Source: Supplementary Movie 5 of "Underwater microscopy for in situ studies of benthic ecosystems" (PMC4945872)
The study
The authors build a diver-deployed underwater microscope that images living seafloor organisms at near-micrometre resolution without touching them, and use it on reef corals, including to watch what neighbouring colonies do when placed close together.

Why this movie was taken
It compares one coral genus, Platygyra, facing four different stimuli on the reef at Eilat (4-8 m depth), at night. Four recordings are shown together; Platygyra is on the left side of each panel. The stimulus is, top left, a small colony of the coral Galaxea brought from the lab; bottom left, a mesh net filled with Artemia (brine shrimp); top right, a loose colony of the coral Stylophora from nearby; bottom right, a loose foreign colony of Platygyra from nearby. Colonies were placed about 1 mm apart. Colours are not described as fluorescent markers. Images were taken with the 3x objective at 1 frame per second and play at 480x live speed. Each panel has its own clock (minutes, upper right), running from 0 to about 248 min. Scale bars 1 mm.

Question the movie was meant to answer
Does Platygyra respond to what is placed beside it, and does any response depend on the type of stimulus?

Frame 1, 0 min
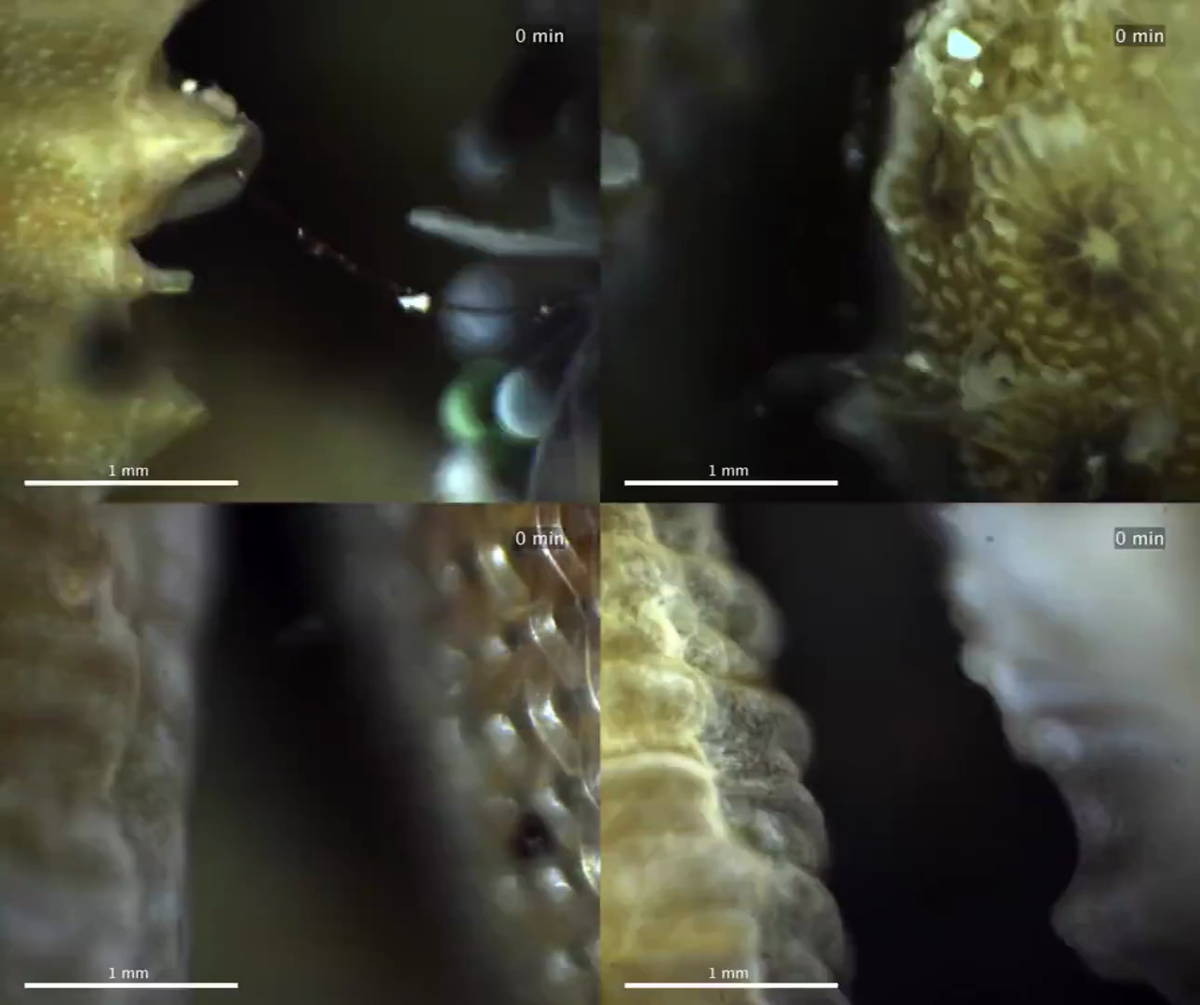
Each panel tests whether a Platygyra colony can tell what its neighbour is, and whether it responds with its digestive tissue. Platygyra is a brain coral: its polyps share a thin, continuous tissue over ridged skeleton, and the golden-brown tone here probably comes largely from symbiotic algae. Inside each polyp, mesenteries partition the gut, and their free edges bear mesenterial filaments, cords rich in stinging cells and enzyme-secreting gland cells. In other studies, corals push these filaments out through the mouth or body wall to digest food or a competitor's tissue. The four stimuli separate possible cues: prey (Artemia in mesh), two other genera (Galaxea and Stylophora) and a foreign member of its own genus.

At the start, Platygyra shows no clear attack, and its tissue still covers the margin. Facing the foreign Platygyra, that margin swells into translucent lobes, probably inflated with fluid, with open water beyond. Opposite the mesh the edge is smooth. Tissue-clad projections face Galaxea, where the particle-studded strand spanning the gap is probably mucus, though a filament cannot be excluded. Platygyra is too blurred opposite Stylophora to judge; the faint wisp there lies against Stylophora's contracted-looking polyps, so its source is uncertain.

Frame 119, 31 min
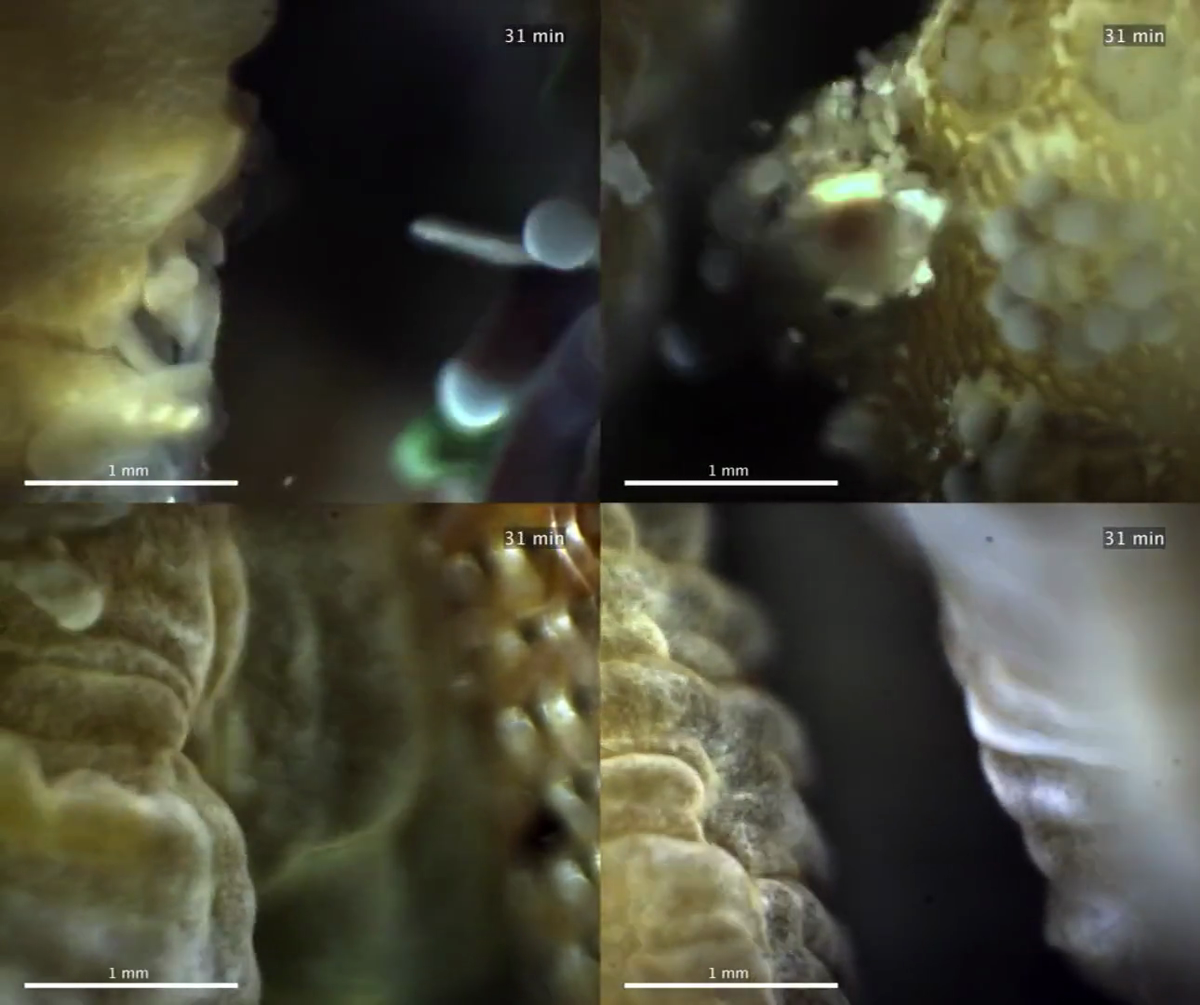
Platygyra already seems to be extending digestive tissue toward two of its neighbours, earliest toward Galaxea. A dark Galaxea tentacle reaches Platygyra's lower projection at about 1 minute and returns to it until 6 or 7, so touch may be the trigger. Smooth pale bodies push out from under the upper projection from about 1 minute. By 5 to 7 minutes one opens into a clear sheet with a thick rim, as expected of a mesentery edged by its filament; it hangs past the lower projection at 10 to 16 minutes, and another body coils tightly at 21. Tentacles remain possible, but the coils and membranes make filaments likelier. None crosses to Galaxea, and most have shortened by 31 minutes. The mucus-like strand swings down and its bright particle lodges on the lower projection.

Beside the Artemia, a translucent fold swells within 5 minutes, probably with gut fluid, and later spans most of the gap. A pale cord slides along the mesh from about 17 to 22 minutes, then withdraws, perhaps a first filament probing the prey.

Stylophora's polyps open from 10 to 14 minutes, without visible attack. The two Platygyra colonies stay roughly 1 mm apart.

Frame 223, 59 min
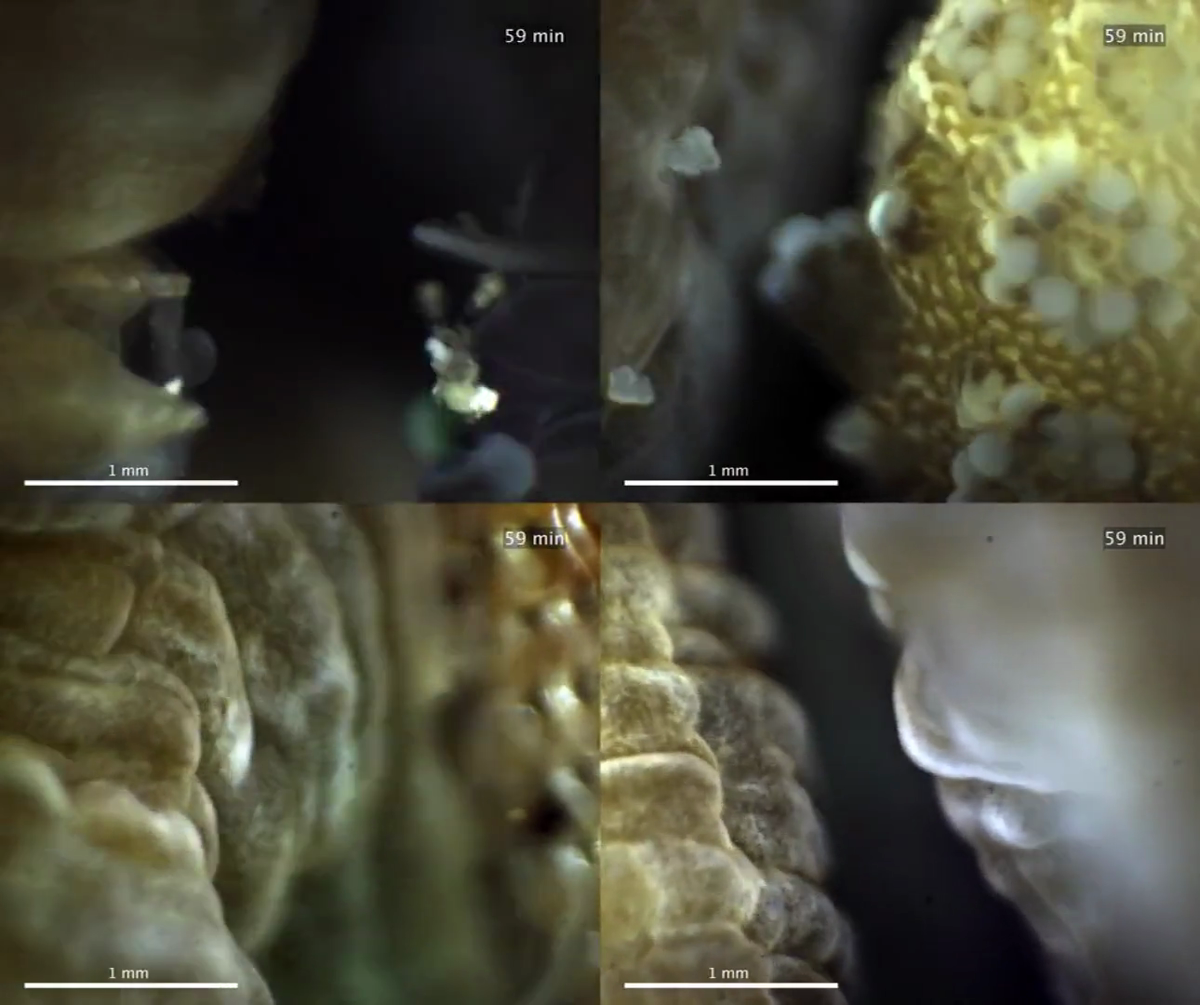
Platygyra is now reaching toward the Artemia mesh with what look like both prey-catching and digestive organs. Finger-like, knobbed tentacles with pale tips stretch over the fold from about 36 to 58 minutes; the knobs are probably clusters of stinging cells. Slender, smooth cords loop beside the mesh from about 41 minutes, and by 50 a long one curves up through the gap. Their smooth surface and hairpin loops set them apart from the tentacles and fit mesenterial filaments, although their origin is hidden. The cords withdraw by about 55 minutes and the tentacles by 59, while the fold stays inflated, so the extension is a reversible bout, probably driven by prey chemicals.

Opposite Galaxea, Platygyra's upper tissue swells into a smooth bulge. The filament-like bodies and thin sheets in its notch mostly retract by about 53 minutes, and none crosses. Stylophora clears its particle cluster by about 46 minutes, as its marginal polyp spreads, then partly contracts; Platygyra's blurred tissue moves closer. The foreign Platygyra inflates its margin, narrowing the gap to about half a millimetre along its middle, while its neighbour barely changes: still no sign of attack.

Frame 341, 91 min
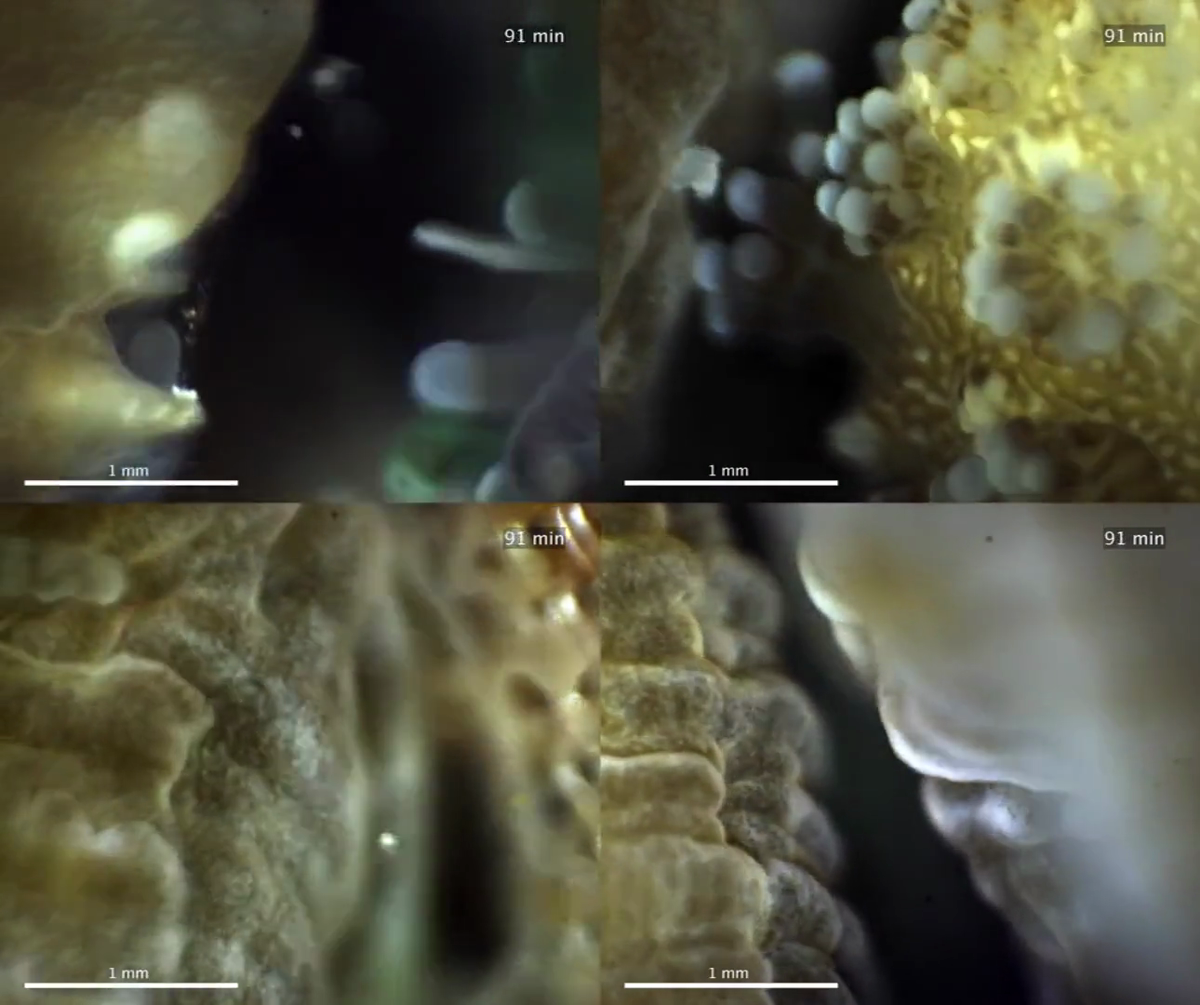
Platygyra's strongest engagement is still with the Artemia, and it comes in cycles. The fold beside the mesh draws back by 69 to 75 minutes, then swells again, and by 91 minutes it occupies most of the gap, as expected if fluid is moved in and out of soft tissue. From about 71 minutes strands appear over the mesh, becoming a perforated pale-brown sheet. This is probably a tangle of Platygyra's filaments and their membranes reaching the food, but its attachment is hidden.

Facing Galaxea, pale, sausage-like bodies return between Platygyra's projections from about 62 minutes, one curled at 62 to 65 and several lining the margin through 79, then largely withdraw by 86. Their coils resemble those of the first half hour, so this is probably a second, weaker bout of mesenterial filaments, though tentacles remain possible; none crosses. The beaded threads are probably particle-trapping mucus. Galaxea's tentacles sweep into the gap at 84 and 91 minutes, a possible touch or chemical cue.

Stylophora's marginal polyps reopen, bringing tentacles close to Platygyra without a visible counterattack. The foreign Platygyra keeps inflating, yet its neighbour barely responds.

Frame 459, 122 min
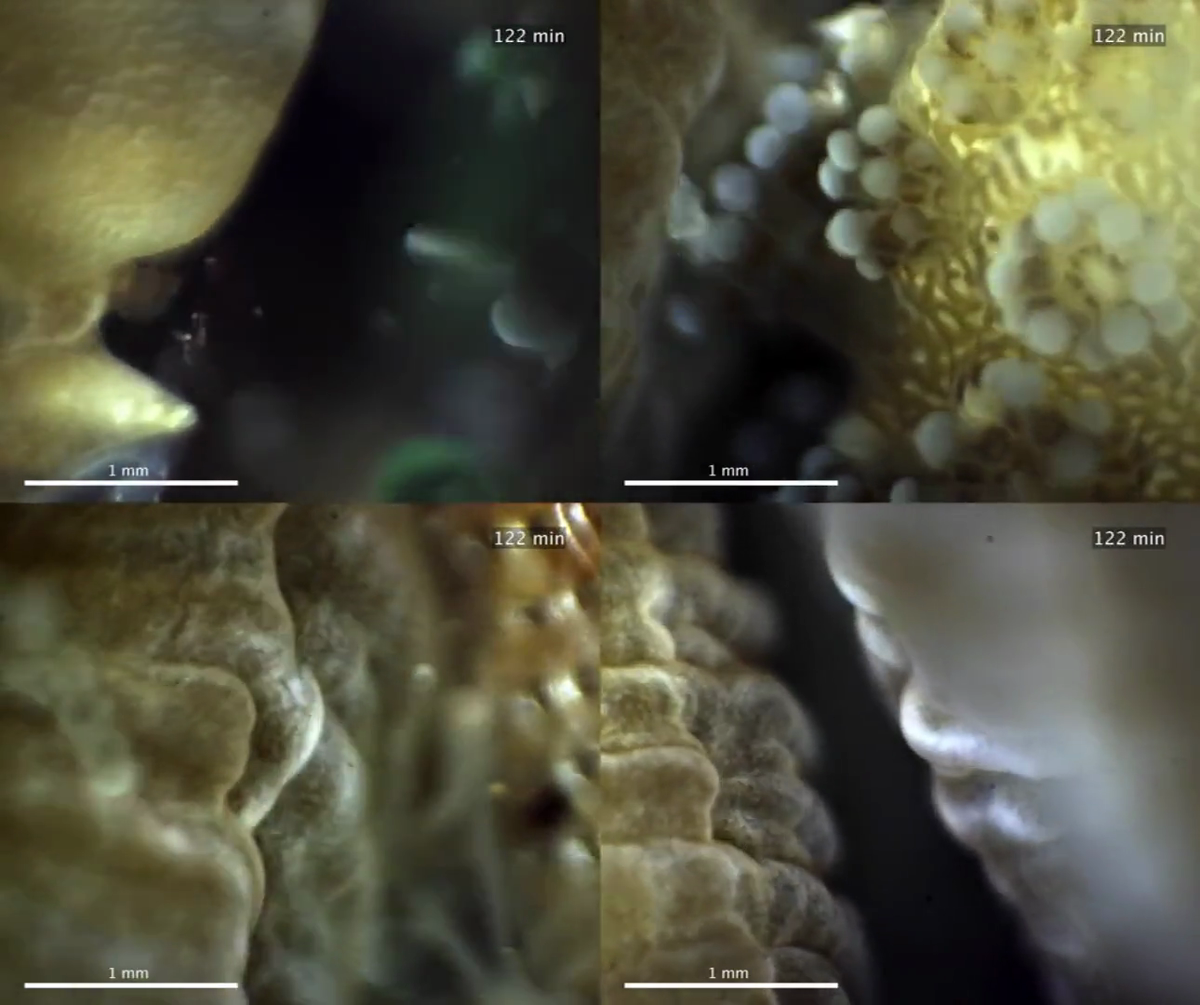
Platygyra is now working the Artemia mesh with organs that look increasingly like mesenterial filaments. Pale, thick cords loop on the mesh at 96 minutes and form distinct coils by 107 to 112. Another body rises beside the mesh from 109 minutes and by 112 to 113 broadens into a clear sheet edged by thick cords. That is the form expected of a mesentery carrying its filament, and it lacks the knobs of Platygyra's tentacles. Its origin is still hidden, but coiling against food suggests that stinging and enzyme-secreting cells are being brought to the prey; digestion itself is not visible. By 122 minutes the cords have largely left the mesh, while slender extensions remain in the gap and the fold has bunched into lobes, another reversible bout.

Galaxea evokes no comparable response in this half hour: Platygyra stays swollen without extending filaments across. Stylophora's tentacles hover near Platygyra's margin; its facing polyp tightens at 117 minutes as pale particles lie among the tentacles, perhaps after food capture, then reopens. The foreign Platygyra now deflates slightly, widening the gap, and neither colony attacks.

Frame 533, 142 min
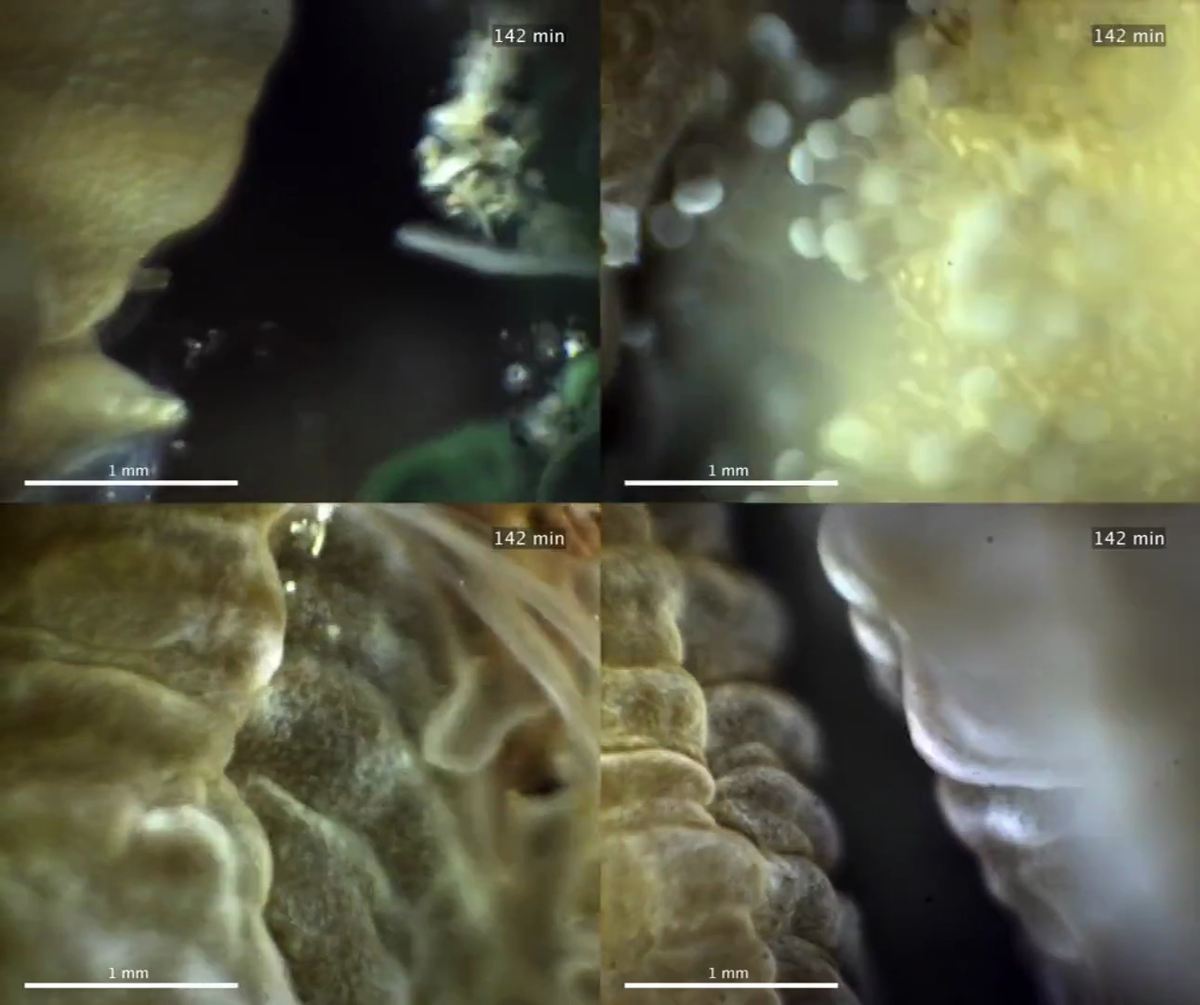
Platygyra has begun another bout at the Artemia mesh, and the anatomy now points more firmly to its digestive tissue. By 126 minutes translucent folds with paler rims reach the mesh; they lengthen into fingers by 133, loop at 136, and form a blunt lobe beside stretched strands at 142. A thin sheet edged by a thicker cord resembles a mesentery bearing its filament, although the attachment remains hidden and stretched body wall is possible. Platygyra's fold meanwhile bunches and spreads repeatedly, probably as muscle and fluid reshape it.

Facing Galaxea, Platygyra's bulge draws back slightly and by 132 minutes bares a short, square-ended rod in its notch. The rod sits where it did at the start, so it is probably a skeletal tooth that the swollen tissue had been covering; nothing crosses. Particles clump near Galaxea, probably in mucus. Stylophora keeps its facing tentacles open; a haze then veils its polyps, so mucus release or contraction cannot be judged. Between the two Platygyra colonies, small margin changes leave the gap open, still without attack.

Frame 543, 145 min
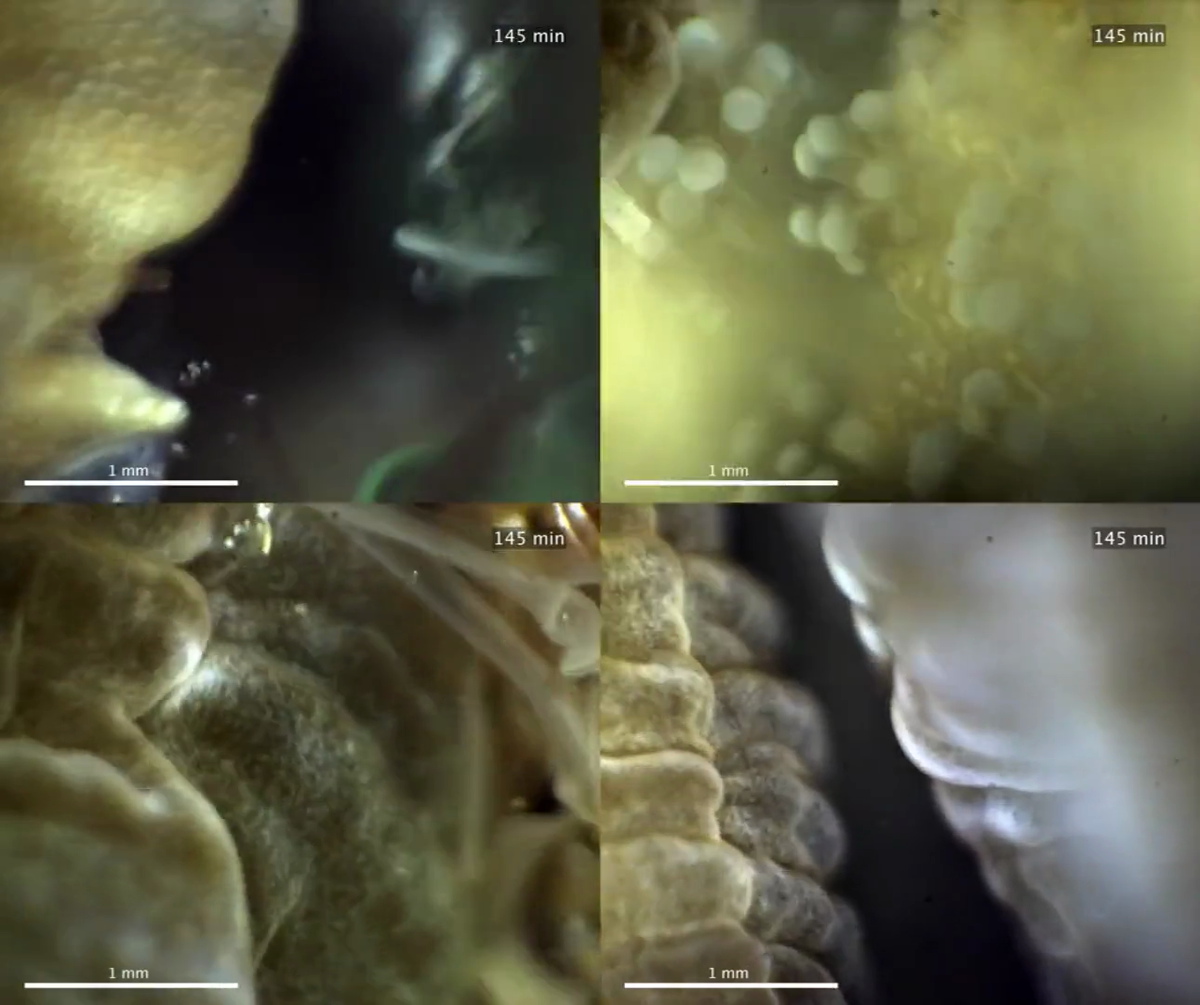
Platygyra reshapes its tissue fastest beside the Artemia, within about two minutes. Its upper marginal lobe rounds up and draws back from the mesh while the lower folds merge into a smooth swelling, probably as muscle contracts locally and gut fluid shifts. The thin, speckled fold beyond stays expanded over the exposed space. The blunt translucent lobe at the mesh lengthens into a thick-edged pouch by 143 minutes, then narrows by 144 to 145 into a long, thin strand. Such a change fits a flat membrane with a cord along its edge being stretched or turned edge-on, and so strengthens the mesentery reading. A rounded pale end appears farther along the mesh by 145 minutes, its origin unclear.

Stylophora's tentacles re-emerge still open as the haze thins, so its polyps did not contract; mucus or other suspended material near the lens could explain the veil. Galaxea's lower soft tissue pulls back and its particle clump disperses, while facing Platygyra hardly changes. The paired Platygyra colonies swell slightly but keep their gap, with no attack visible.

